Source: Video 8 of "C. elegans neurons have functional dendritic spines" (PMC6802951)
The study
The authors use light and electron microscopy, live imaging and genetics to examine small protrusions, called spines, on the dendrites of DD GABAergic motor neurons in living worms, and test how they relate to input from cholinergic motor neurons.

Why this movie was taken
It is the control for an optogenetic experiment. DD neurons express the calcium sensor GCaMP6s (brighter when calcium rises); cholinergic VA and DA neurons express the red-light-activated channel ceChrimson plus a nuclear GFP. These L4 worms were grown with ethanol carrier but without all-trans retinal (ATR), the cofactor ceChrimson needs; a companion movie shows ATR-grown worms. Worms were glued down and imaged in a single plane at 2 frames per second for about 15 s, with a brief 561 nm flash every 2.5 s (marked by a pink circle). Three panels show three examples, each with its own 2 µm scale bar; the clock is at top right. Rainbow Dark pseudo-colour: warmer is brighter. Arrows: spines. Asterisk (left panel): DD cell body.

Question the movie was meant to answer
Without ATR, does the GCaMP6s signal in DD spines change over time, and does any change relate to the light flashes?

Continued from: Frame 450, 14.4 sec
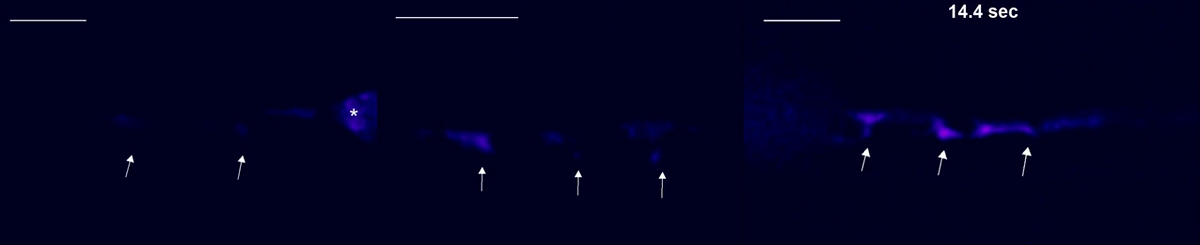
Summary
DD neurons are GABAergic cells that inhibit body muscle opposite the side where cholinergic motor neurons excite it. Acetylcholine reaching their dendritic spines should depolarise them and raise calcium, which GCaMP6s reports. Here ceChrimson lacked its ATR cofactor, so flashes should not have driven VA and DA neurons.

The left neuron's signal fell by more than half in soma, dendrite and spines from 0 to about 1.6 s, then largely levelled off, perhaps as it cleared earlier calcium, though bleaching or focus could contribute. The middle neuron also fell early. The right neuron faded slowly, by about a third in its shaft, while its first two spines changed little.

Six flashes came at 1.0, 3.4, 5.8, 8.2, 10.6 and 13.0 s. The first coincided with the early fall. From the second onward, flash-marked frames were brighter than those around them in all three neurons: clearly in the left and middle, and mostly by 5 to 15% in the right. Most of each rise was gone about 0.6 s later, but after the fourth flash part of the middle neuron's remained until at least 9.6 s.

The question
The movie answers this partly. Without ATR, GCaMP6s does change, and the change includes a small, repeated, flash-linked rise (3.4, 5.8, 8.2, 10.6, 13.0 s) as well as slow decline. No spine shows a sustained rise repeated from flash to flash, judged at about 0.6 s (1.6, 4.0, 6.4, 8.8, 11.2, 13.6 s) and 1.4 s (2.5, 4.8, 7.2, 9.6, 12.0, 14.4 s) after each flash. The companion ATR-grown spines also brighten in flash-marked frames and often drop by the next one, so quick loss cannot by itself rule out calcium. Their fractional rises overlap those in the left and middle neurons here, but some keep raised signal after early flashes and one example grows brighter over later flashes. Some of the control rise is probably not DD calcium, since blurred tissue beside the right neuron gains about 9 to 17% from the second flash on. In other work, worm GABA neurons showed no evoked transients without retinal (PMC6057746). Three examples cannot show how much of the ATR effect exceeds this control; that needs measurements across many spines.

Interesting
1. The left neuron dims early in its soma and processes together. It could be ending a spontaneous transient or a response to the onset of imaging light; one ATR-grown example, which also starts bright, halves in the same time. High confidence in the decline, low in its cause. Record longer before flashing, with a calcium-insensitive co-label, and repeat in *lite-1* mutants.

2. The flash-frame brightenings recur in all three neurons. Each marked frame follows a pause of about 1 s, against 0.3 s for most others, and GFP can recover from a transient dark state when sampling slows (PMC4169462). That or stray flash light may explain the small shared part; the larger left and middle rises might add movement, residual channel activity or a light response. High confidence in the recurrence, low in the source. Keep the pause but omit the flash, use worms lacking ceChrimson or expressing GFP instead of GCaMP6s, and image evenly through the flash.

3. The middle neuron stays raised after the fourth flash, with its first spine about 45% above its earlier level at 9.6 s, shaft and last head included. It could be a spontaneous calcium rise or a shift into focus, since parts of it also moved slightly. High confidence in the step, low in its cause. Use fast volumetric ratiometric imaging with a membrane marker, and test whether such steps occur without flashes.

